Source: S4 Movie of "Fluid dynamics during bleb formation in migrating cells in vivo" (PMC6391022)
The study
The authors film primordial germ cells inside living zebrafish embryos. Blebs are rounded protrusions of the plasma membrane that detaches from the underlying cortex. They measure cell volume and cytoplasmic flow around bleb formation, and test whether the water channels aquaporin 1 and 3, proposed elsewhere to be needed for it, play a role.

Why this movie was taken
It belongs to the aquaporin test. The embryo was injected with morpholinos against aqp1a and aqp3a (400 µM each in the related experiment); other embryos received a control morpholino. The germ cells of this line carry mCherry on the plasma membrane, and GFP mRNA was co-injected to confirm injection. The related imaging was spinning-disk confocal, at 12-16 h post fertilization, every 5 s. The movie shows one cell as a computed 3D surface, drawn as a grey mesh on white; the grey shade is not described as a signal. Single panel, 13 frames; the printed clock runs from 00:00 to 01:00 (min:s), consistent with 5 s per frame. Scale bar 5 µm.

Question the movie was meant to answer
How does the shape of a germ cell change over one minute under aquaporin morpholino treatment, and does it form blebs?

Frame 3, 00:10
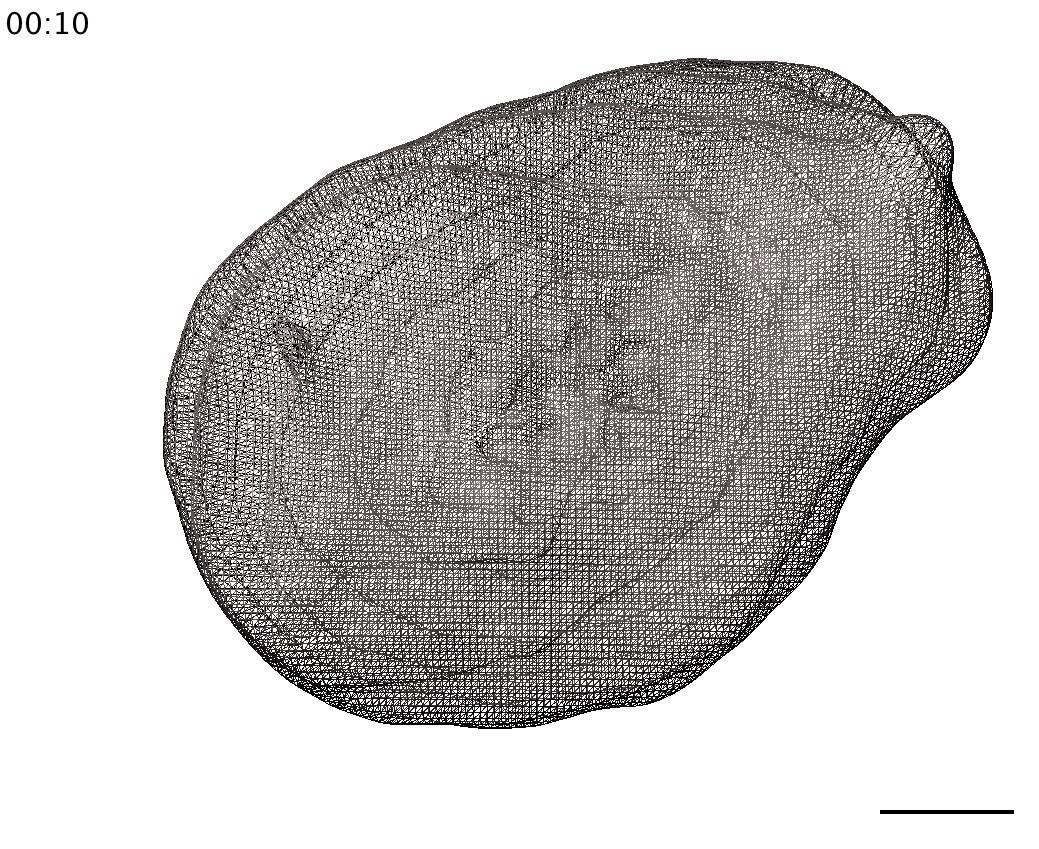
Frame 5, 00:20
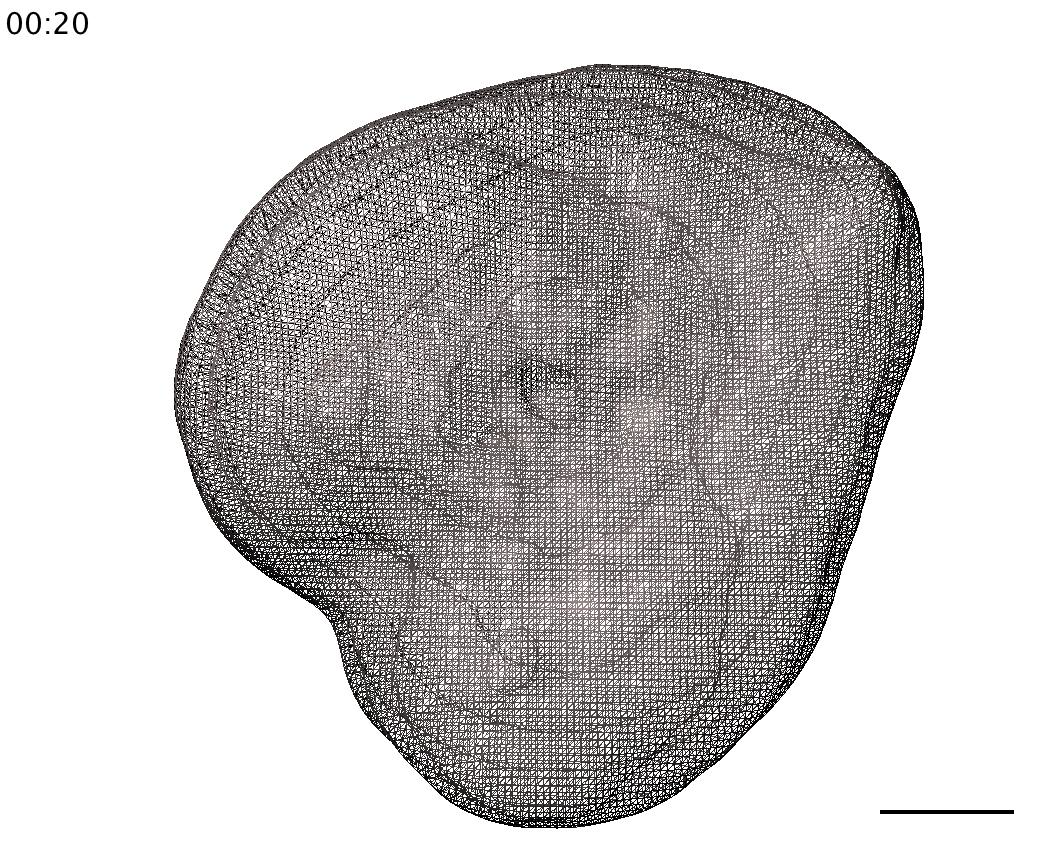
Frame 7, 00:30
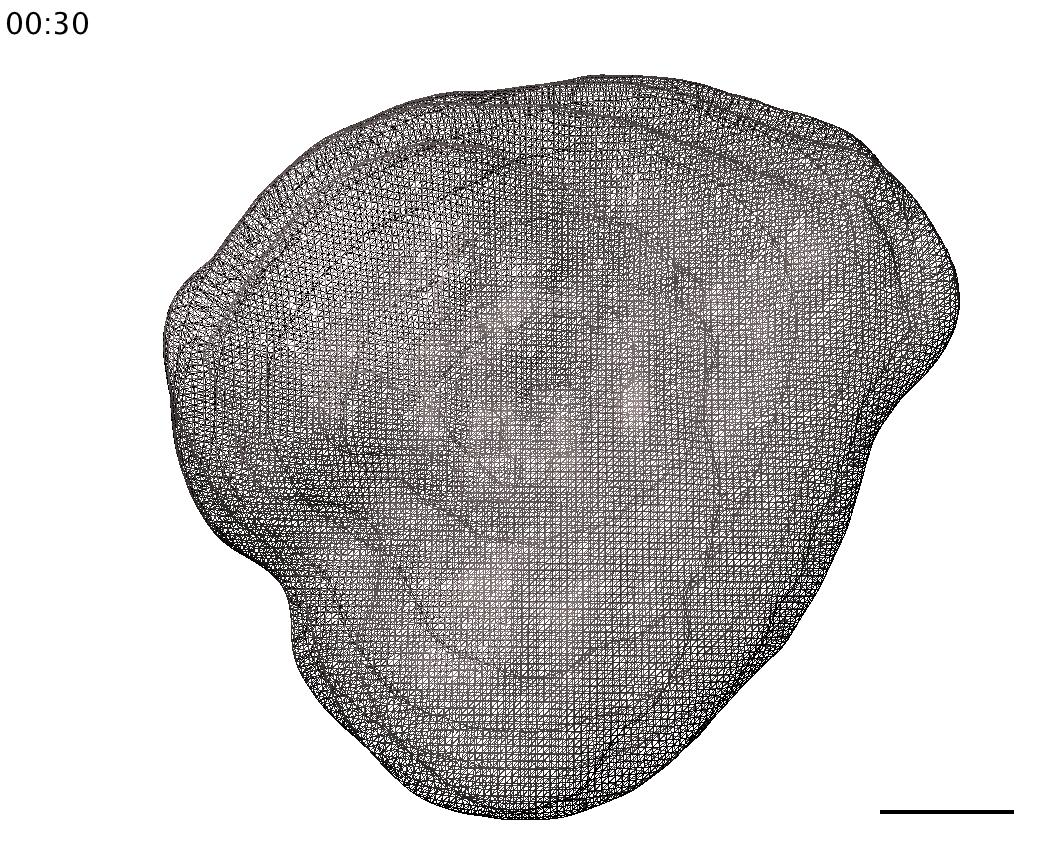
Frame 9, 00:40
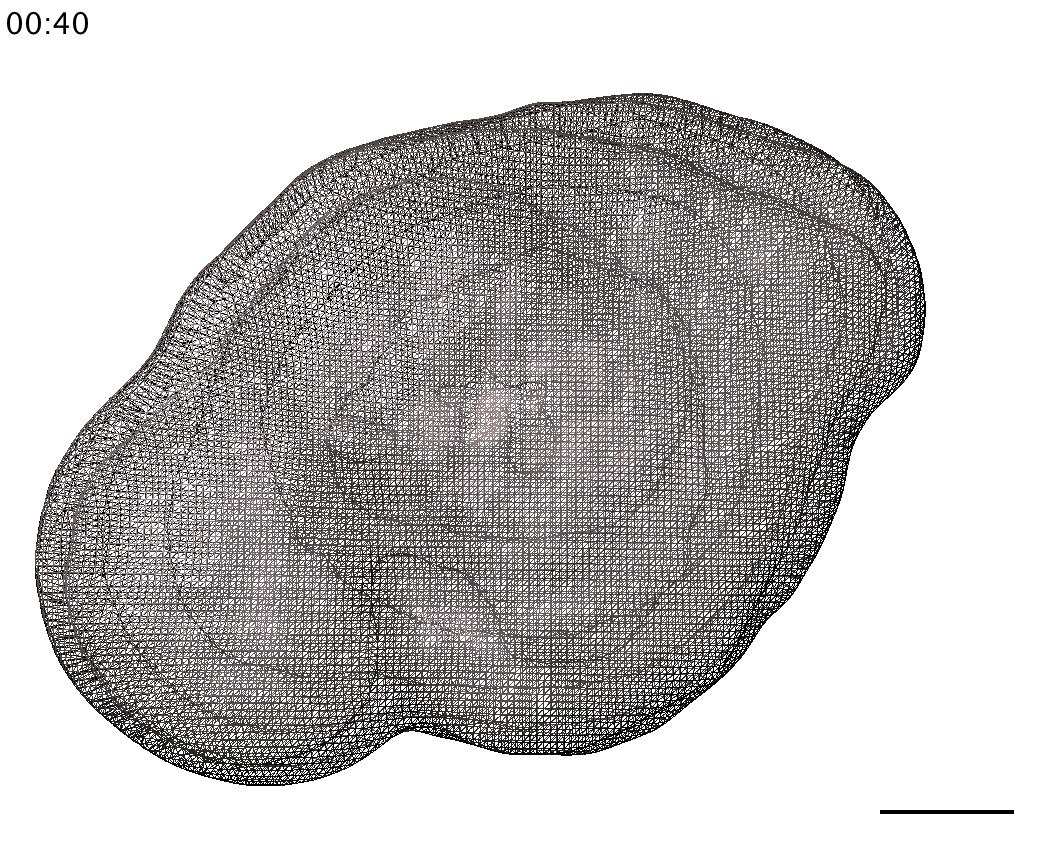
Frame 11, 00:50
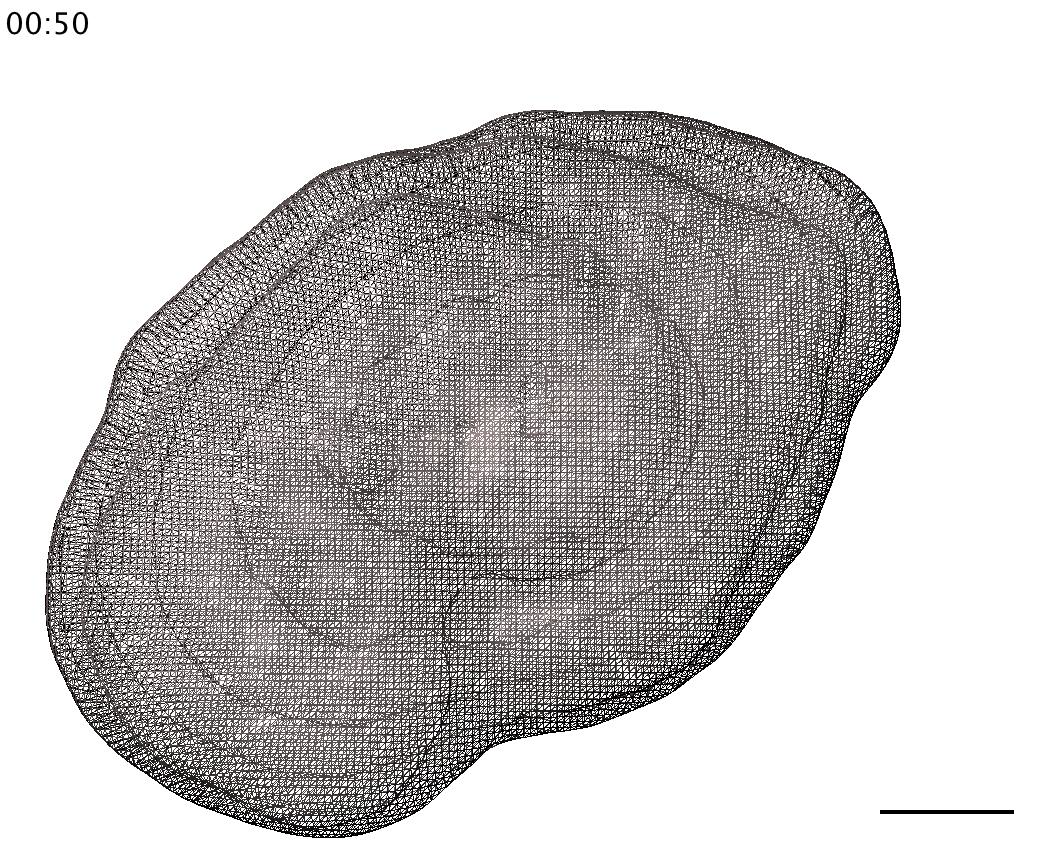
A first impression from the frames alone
Bleb sites progress around the cell in one rotational sense, nearly a full circuit in about 50 s, resembling a circus movement. The frames show the main outward bulges in order: a bud at the lobed end (00:10), a swelling on the adjacent flank (00:15) that shifts farther along to become the dome (00:20), buds at and beyond the notch (00:30-00:35), the largest bleb there (00:40-00:45), a small shoulder beyond it (00:50), a dome on the long flank (00:55), then the hollow next to the lobed end (01:00). The order is clockwise as displayed. Two bulges that appear to slide along the margin (00:15-00:20 and 00:55-01:00) move in the same sense. The notes treat site changes as unordered. Blebs circling the perimeter (circus movements) are known from dissociated fish and amphibian embryonic cells. Inference: membrane detachment at a bleb's advancing edge, with cortex rebuilding at its trailing edge, could carry the protrusive site around the cell. Evidence against a pure circuit: the lobed end re-swells at 00:25-00:35, and the largest bleb widens backward toward the old dome at 00:40-00:45. A slow turn of the whole cell in the same sense may add to the effect.

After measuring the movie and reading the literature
Blebs sliding sideways, but no proven circuit
In this one-minute film the bulges of one fish germ cell shift sideways along its edge but also reverse and jump, so a one-way circuit is not shown; in another film from the same paper, two of three bulges on one cell do slide the same way around about a third of its outline.

The first reader proposed that the bulges of this aquaporin-morpholino germ cell march clockwise around its margin in nearly a full circuit. The tests that this needs came out against it, or could not be run: bleb order is not distinguishable from chance, growth reverses, and one fixed view without actin, with 5 s frames, cannot show the full surface or the mechanism.

The bulges are mostly real. Outline differences and growth by angle show a bud at 348° at 00:10, then growth at 37°, 88° and 126° by 00:25: a true clockwise sweep. Then the lobed end swells out of turn, and the largest bleb moves the other way, 170°, 149°, 117°, between 00:35 and 00:45. At 00:50 nothing grows more than 0.34 µm, so the bridging shoulder is not a growing bleb. The next dome lies about 150° away and takes one clockwise step.

Seven of nine dominant steps are clockwise, but shuffling gives p=0.10-0.19; none of five event lists reaches 0.05. The nearest is four separate blebs, three of three steps clockwise, p=0.05-0.10, so a weak bias stays possible. The lagged kymograph shows none (p=0.67-0.87). The cell's long axis turns slightly counter-clockwise late on, so clockwise rotation does not explain it.

No full circuit appears in any of four other distinct cells measured. One cell, in S6 (2 s frames), does show one-way travel: two of its three blebs have fronts sliding 245→350° in about 12 s and 230→345° in about 22 s, in the same sense, with a membrane-labelled line at the bleb base. This is one cell and one plane. S3 cell 2 hints at the opposite sense, confounded by an outline turn. The DN-ROK cell hardly blebs. Whether the morpholino alters direction was not tested.

The paper counts blebs without positions (S3 Fig), says tumbling cells bleb in all directions, and Fig 3 stops at 16 s, before most of the slide. The nearest paper opened, PMC7588466, found most consecutive blebs within 0-40° in control germ cells. That already predicts neighbouring placement; only the sense and sliding of blebs in the S6 cell are left over, a variant of known circus movements.

My reading, about 70%: neighbouring and sideways-spreading blebs of either sense that lined up by chance. Cause and mechanism are untested. The useful follow-up is fast imaging with cortical actin in many cells, scoring travel direction.

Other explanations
1. A true one-way circuit, under-sampled at 5 s: about 8%. For: first arc about 9°/s, close to S6's 5-9°/s. Against: largest bleb reverses, lobed end re-grows out of turn, about 150° without notable growth at 00:50. 
2. Partial circus-like arcs with no fixed sense, as the main process: about 15%. For: S6 and the first S4 arc. Against: 5 s frames cannot separate one moving bleb from a new neighbour. 
3. Whole-cell clockwise rotation: about 2%. The fitted axis turns slightly the other way late on. 
4. Projection: blebs toward or away from the viewer could make or break the order; about 5% as the whole account, and untestable here. S1 and S3 show large face-on blebs. 
5. Aquaporin morpholino effect on bleb order: under 2%, but direction was not compared across treatments. S6, with no morpholino described, has the stronger travel; bleb frequency is unchanged (S3C Fig, p=0.39).

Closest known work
PMC7588466 (opened, passages only), nearest: zebrafish germ cells, angle between consecutive protrusions, controls mostly 0-40°, wider after E-cadherin reduction. Same: cell type and neighbouring placement. Left as new: only a sense of travel and a sliding bleb, in one S6 cell. 
PMC6391022 (source, opened). 
PMC9337749 (opened, passages), bleb review: consecutive blebs, no circus passage returned. PMC5010735 (opened): blebs and run/tumble in mesendoderm, no circus passage. PMC3989058 and PMC3863412: opened, no match. 
PMC5532237 (abstract only): concave regions favour blebs in Dictyostelium. 
Circus movements in dissociated fish and amphibian embryonic cells: established knowledge, papers not found or opened.

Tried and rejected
Fixed-centre and centroid kymographs, two thresholds, growth capped: no clockwise bias in S4. The same measure finds S6 (asymmetry 0.54-0.75, p<0.025 in all four variants), but those p values are too optimistic: frames within one bleb are not independent, so it is really two episodes in one cell and one optical plane. S6's outline registration also shifts +5 to +15° per 2-s-pair during travel; bleb movement could cause that, and nuclear rotation was not measured. Event-order tests with five lists. First script returned nothing, redone. S3 late masks are ragged and not relied on. µm speeds dropped because bars disagree.

